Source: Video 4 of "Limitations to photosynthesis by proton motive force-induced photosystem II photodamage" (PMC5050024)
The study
The authors made Arabidopsis thaliana lines ("minira") in which a knockout of the chloroplast ATP synthase gamma subunit ATPC1 is complemented with ATPC1 carrying amino acid changes taken from ATPC2. They use them to ask how proton efflux from the thylakoid lumen affects photosynthesis. The second number in a line's name marks an independent transformant.

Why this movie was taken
It is day one of a three-day whole-plant chlorophyll fluorescence screen, with constant white light of 100 µmol photons m−2 s−1 over a 16 h photoperiod. Sixteen three-week-old plants are shown in a labelled 4 × 4 grid: wild type Ws-2 at top left, the rest minira lines. Colour is not raw brightness but calculated qE, the pH-dependent quenching of chlorophyll fluorescence, from blue (low) to magenta (high); white is not explained in the caption. There are 16 frames, measured hourly; the printed clock runs from 06:59 to 21:59. No scale bar.

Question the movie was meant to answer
What is the level of qE in each line compared with wild type, and does it change over a day of constant light?

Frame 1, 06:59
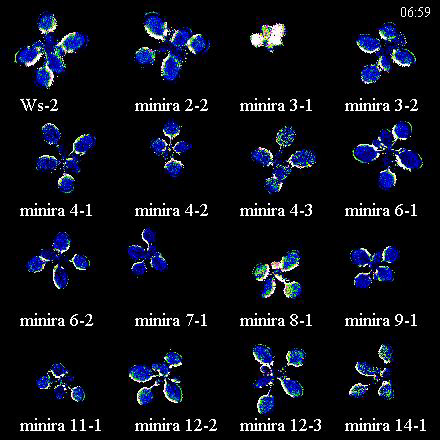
In each leaf, photosynthetic electron transport pumps protons into the thylakoid lumen, and the ATP synthase lets them out to make ATP. The γ subunit forms part of its rotating shaft and carries its redox regulation. If efflux is slow relative to influx, the lumen acidifies. From other work, acid protonates PsbS and activates violaxanthin de-epoxidase, so antennae shed energy as heat; this is qE. Swapping ATPC2 residues into ATPC1 therefore tests whether altered efflux changes lumen pH, with qE as the readout.

At this first measurement, Ws-2 and most lines hold low qE across their blades, so modest light is probably acidifying the lumen only weakly. Ws-2 is not the lowest: about an eighth of its blade area already shows intermediate qE, and only minira 8-1 and 3-1 clearly exceed it. Minira 8-1 has patchy intermediate qE in its blades and higher values at the rosette centre; the speckle in 4-3 and 14-1 is no higher on average than Ws-2. Tiny minira 3-1 has white blades beside one small leaf of intermediate qE. The paired efficiency image shows low but readable photosystem II efficiency in it, so off-scale qE is likelier than a failed calculation. Its sister 3-2 stays low, so transgene expression or insertion site may matter as well as the substitution. Small size alone does not predict qE, since 11-1 and 7-1 are lowest. The bright leaf rims, found even in Ws-2, probably reflect leaf movement between component images.

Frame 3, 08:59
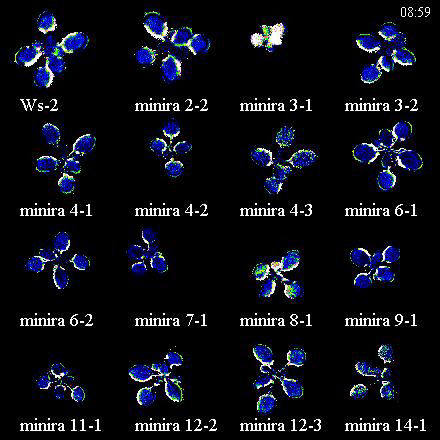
Thylakoid energy balance is already shifting across the whole set of plants: blade qE slips lower in every line over two hours of constant light. The fall is small in Ws-2 and larger in 7-1 and 6-1, so proton influx and efflux, or the fluorescence reference they are judged against, are not yet at a daytime steady state.

Minira 8-1 changes most. Its blades hold their patchy intermediate qE through the 07:59 measurement, then partly relax by 08:59, when raised patches remain strongest in two leaves and the rosette centre stays high. Its lumen is probably becoming less acidic, perhaps because carbon fixation now uses ATP faster and returns ADP and phosphate to the synthase. Reductive activation of the γ subunit occurs even in very dim light (PMC5413553), so it is a less likely cause. Zeaxanthin build-up would tend to raise qE, not lower it. Photosystem II efficiency in 8-1, imaged in parallel, hardly changes, so weaker proton pumping is not evident.

Minira 3-1 keeps white blades, with a few lower values appearing in one leaf and the small intermediate leaf unchanged, so its very high reading is persistent. 4-3 remains speckled.

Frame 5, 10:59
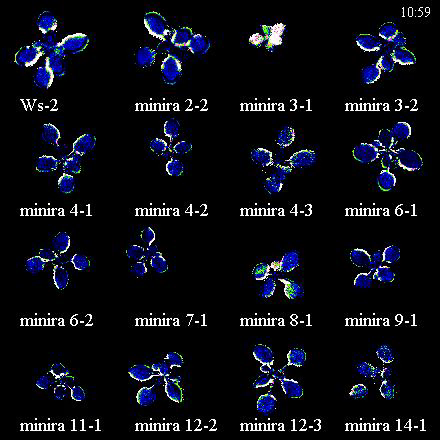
Lumen acidification keeps easing in minira 8-1 while qE also sinks further in Ws-2 and every other line, so part of 8-1's fall belongs to a change shared by all sixteen plants. In 8-1 the decline is uneven: one blade that was still speckled at 08:59 falls close to wild-type level by 10:59, but two others keep intermediate patches over about a third of their area and the rosette centre stays high. These leaves share a genotype and nominal light, so the differences probably reflect leaf age, local CO2 supply or uneven transgene expression. Minira 4-3 loses most of its speckle, and 14-1 fades in its upper leaf.

Faster efflux as ATP demand rises remains one explanation. Accumulating photosystem II damage is a poor one: in parallel images of the same plants, photoinhibitory quenching falls as well and photosystem II efficiency holds nearly steady. Because both quenching values are ratios to an earlier maximum fluorescence, chloroplast or leaf movement could also lower both together.

Minira 3-1 remains mostly white in its blades, but near-maximal and lower values now mix into one leaf, which supports an off-scale reading.

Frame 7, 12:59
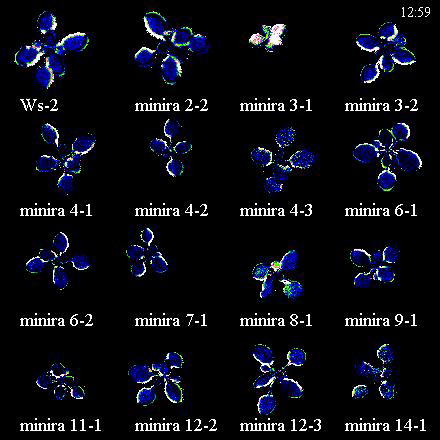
Minira 8-1 keeps drifting toward wild-type qE. In its two patchy blades, intermediate qE weakens, leaving scattered points in one and a smaller patch in the other. The rosette centre, still near the top of the scale at 11:59, now shows mostly mid-scale values. Since its amino acid substitutions and the light are fixed, this hours-long decline must come from something else, plausibly rising stromal ATP use that speeds proton efflux. Neither a loss of photosystem II pumping nor quenching that has become slow to relax fits well: efficiency in 8-1 stays level and its photoinhibitory quenching falls in the same leaves.

The drift is not peculiar to 8-1. Ws-2 and all the other lines also sink to lower qE than at 10:59 or 06:59, and 7-1 and 11-1 now lie very near zero. A daily change common to the plants, whether in metabolism or in chloroplast and leaf position, therefore probably underlies much of it.

Minira 3-1 shifts slightly: more near-maximal values appear within the white of its blades, which fits very high, slowly easing qE. Minira 4-3 stays faintly speckled.

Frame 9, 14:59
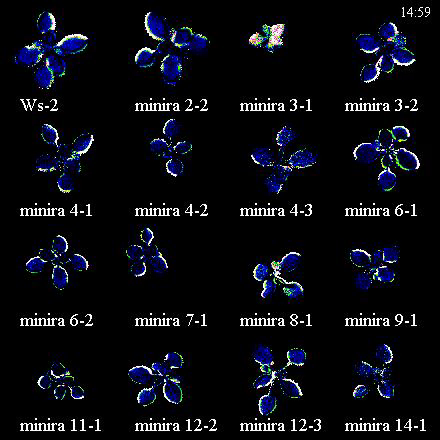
Quenching approaches its daytime low in nearly all plants, and minira 8-1 takes part: its typical blade level now equals that of Ws-2, with only local tissue above it. One patchy blade keeps only scattered raised points. Another retains an intermediate patch over about a sixth of its area, in the part nearer the rosette, and the centre's high spot contracts further, although this leaf is also foreshortened. A plant-wide signal such as rising ATP demand could still leave this remnant, because these tissues began highest. Cells there may be younger, since Arabidopsis leaves mature from tip to base, or they may make less functional synthase.

Minira 3-1 shifts more clearly than before: by 14:59 near-maximal values pepper its blades, true white has fallen to about a third of the rosette and intermediate values occupy more of it. This graded change further supports off-scale qE coming down.

Ws-2 too has lower qE than in the morning, so time of day matters even in the wild type. Because it falls less than the others, every line except 3-1 and 8-1 now sits below it. Photosystem II efficiency stays nearly constant in Ws-2 and 8-1, so proton input has probably not collapsed.

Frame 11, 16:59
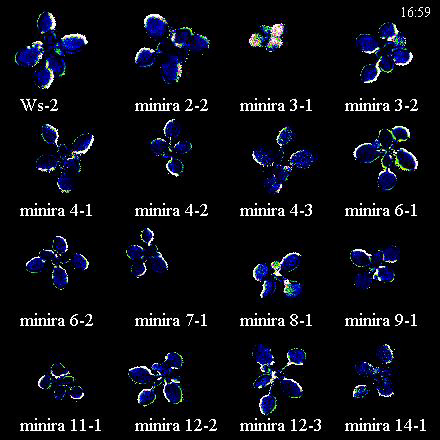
Lumen pH in minira 8-1 now seems to be settling rather than continuing to recover. The blade with the lasting patch keeps intermediate qE toward the rosette, and by 16:59 the patch looks slightly broader, with a few very high points by the petiole. The rosette centre stays mid-scale. Proton influx and restricted efflux may have reached a new local balance there. The leaf also presents more of its surface than at 14:59, so the apparent broadening is uncertain.

The levelling is general: Ws-2 and most other lines change little between 14:59 and 16:59, after falling all morning. A trough reached together by plants with different γ subunits points to something shared, such as a daily rhythm in carbon metabolism or in chloroplast and leaf position, with the substitutions setting how high each line sits. Some blades look shortened here, as in 2-2, but the rosettes keep their full outline in the parallel efficiency images, so mismatch with an earlier reference image explains this better than steep blades shading themselves.

Minira 3-1 keeps white and near-maximal qE in its blades, with lower values at the centre and mixed into one leaf. Most lines remain below Ws-2; 4-3 and 14-1 show only small fluctuations.

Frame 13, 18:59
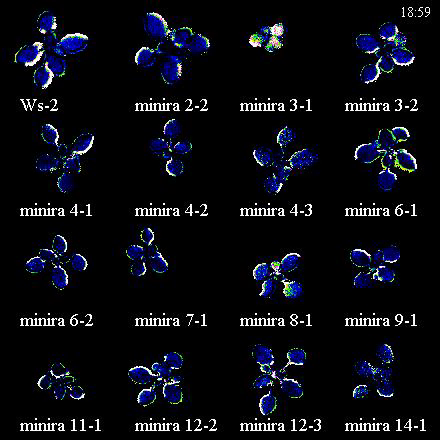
Lumen acidification in minira 8-1 has stopped easing and sits on a plateau. Its patchy blade holds intermediate qE over about a fifth of its area from 16:59 to 18:59; a few higher values gather near the petiole, and the rosette centre keeps mid-scale to near-maximal points, but the leaf as a whole has not risen. Since those points border a rim affected by leaf movement, a local climb is unproven. A slow balance between influx and efflux at a restricted synthase would hold such a level.

Most other lines, including 2-2 and 7-1, are now flat or slightly above their afternoon low, so the shared decline has ended. If this is the start of a rise, stromal ATP use may be slowing as carbohydrate accumulates, leaving less ADP and phosphate for the synthase; that is a guess.

Minira 3-1 is mixed: in one leaf intermediate qE now occupies more of the blade, while another stays white or near-maximal. Leaves of one plant thus differ under the same light, as in 8-1.

Ws-2 blades stay low even as their movement rims thicken, and 4-3 keeps its faint speckle.

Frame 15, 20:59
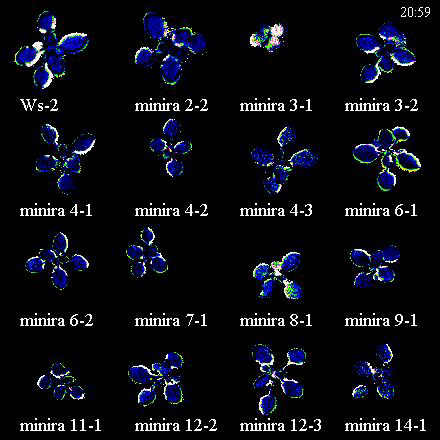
Lumen acidification in minira 8-1 is rising again as the 16 h photoperiod nears its end. In the patchy blade intermediate qE jumps from about a fifth to over a third of the area by 19:59 and stays there at 20:59, spreading well beyond the petiole, and a neighbouring leaf that was nearly clear carries more raised points. The rosette centre keeps mid-scale to near-maximal values. Slower stromal ATP use late in the day could explain it by leaving less ADP and phosphate for a restricted synthase, but qE alone cannot show this. Photosystem II efficiency in 8-1 has not visibly changed, so extra proton pumping is not evident.

The rise is shared: Ws-2 and most other lines also climb gently from their afternoon low, though they remain below their morning levels. Photoinhibitory quenching rises alongside qE in 8-1's leaves, so a shift in the fluorescence reference could contribute.

Minira 3-1 also reverses: white spreads back through one blade, while others and the centre keep intermediate values, so its easing has stopped. Minira 14-1 keeps faint speckle in its lower leaves. Ws-2 stays low, so a long day of this light does not strongly acidify the lumen when proton efflux is normal.

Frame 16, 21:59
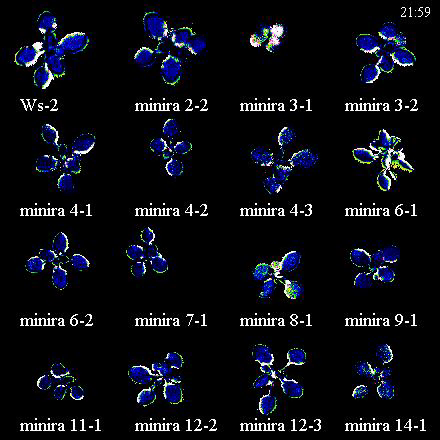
Quenching rises to the last measurement in most plants, and minira 8-1 shows it best: raised qE fills more of one leaf, and the patchy blade keeps intermediate qE over more than a third of its area, with more very high points. Ws-2 and nearly all other lines end slightly above their afternoon low but below their morning level. A slow evening rise under constant light therefore belongs to the set of plants, with 8-1 expressing it from a higher base. Its cause remains open; falling ATP use is one possibility, and a change in leaf or chloroplast position is another.

Minira 3-1 stays very high, with white covering about two fifths of the rosette and more of one blade than at its evening low, beside intermediate tissue.

Minira 6-1 appears to narrow and fold within the hour, but its blades keep their full outline and almost their whole area in the parallel efficiency image. The rosette has instead shifted by roughly a quarter of a blade length and turned slightly, while its neighbours stay put. The folds are where displaced leaves no longer overlap their earlier reference, so neither wilting nor 6-1's qE can be read here; photosystem II efficiency is unchanged.

Lasting high qE appears in only two plants, not as a general response to this light.

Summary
Electron transport pumps protons into the thylakoid lumen, and ATP synthase releases them to make ATP. When efflux lags influx, the lumen acidifies and, as known from other work, PsbS and zeaxanthin raise qE. Ws-2 and most minira lines kept low blade qE from 06:59 to 21:59, so this modest light acidified their lumens only weakly. The level was not constant: qE fell in all sixteen plants through the morning, reached a low around 14:59 to 17:59 and crept up in most by 21:59.

Minira 3-1 had white blades at 06:59. Near-maximal and intermediate values spread through it by 14:59 and 18:59, then white partly returned by 21:59. Minira 8-1 began with patchy intermediate qE, fell to a local remnant by 14:59, held until 18:59 and rose again in two leaves by 21:59. Parallel images show nearly steady photosystem II efficiency in Ws-2 and 8-1 and photoinhibitory quenching that falls rather than builds up in the morning, so damage is a poor explanation. Changing ATP use, or fluorescence shifts from chloroplast and leaf movement, could be shared causes.

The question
The movie answers well for rank and timing, less for size. Compared with Ws-2, qE is clearly higher in 8-1 and far higher in 3-1 (06:59). The other lines, including 4-3 and 14-1, are not clearly above Ws-2 in the morning and lie below it by the afternoon (14:59), lowest in 11-1 and 7-1. Over the day, every plant falls and most partly recover (06:59, 14:59, 21:59); 8-1 falls to the typical Ws-2 level and rises again, while 3-1 eases but stays high.

White lies above the top of the scale rather than marking failure, since on day two the same plant climbs through every step into white at higher light; 3-1's true level is therefore unknown. Each line is one plant. Because qE is calculated as FM/FM′ − FM/FM″ (PMC5853797), a change in apparent fluorescence can imitate a pH change. The movie does not measure proton efflux, so it cannot show that slow efflux causes the high qE.

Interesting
1. Minira 3-1 and 3-2 should carry the same substitutions, yet only 3-1 is tiny with an extreme signal and low photosystem II efficiency. Massive loss of ATP synthase is known to raise proton motive force, quench early and repress electron flow (PMC4383579), so transgene expression or insertion site may limit functional synthase. The contrast is clear, the cause uncertain. Compare ATPC1 protein, map the insertions and measure proton conductivity by electrochromic shift decay in several siblings.

2. In 8-1, high qE persists and returns mainly in particular leaves, on top of the shared daily course. Leaf-specific ATP use, leaf age or uneven synthase content could set the higher local base. I am confident of the fall and fairly confident of the return, since most other plants rise too. Repeat with flattened leaves, replicate plants and changed CO2, measuring proton conductivity leaf by leaf.

3. Plants with different γ subunits share a daily fall and evening rise in qE under constant light, while photosystem II efficiency barely moves. A metabolic or clock rhythm in proton efflux is possible, but chloroplast or leaf movement relative to an earlier reference would look similar. Repeat with movement-corrected imaging and a fresh dark reference, follow proton conductivity through the day and test clock mutants.

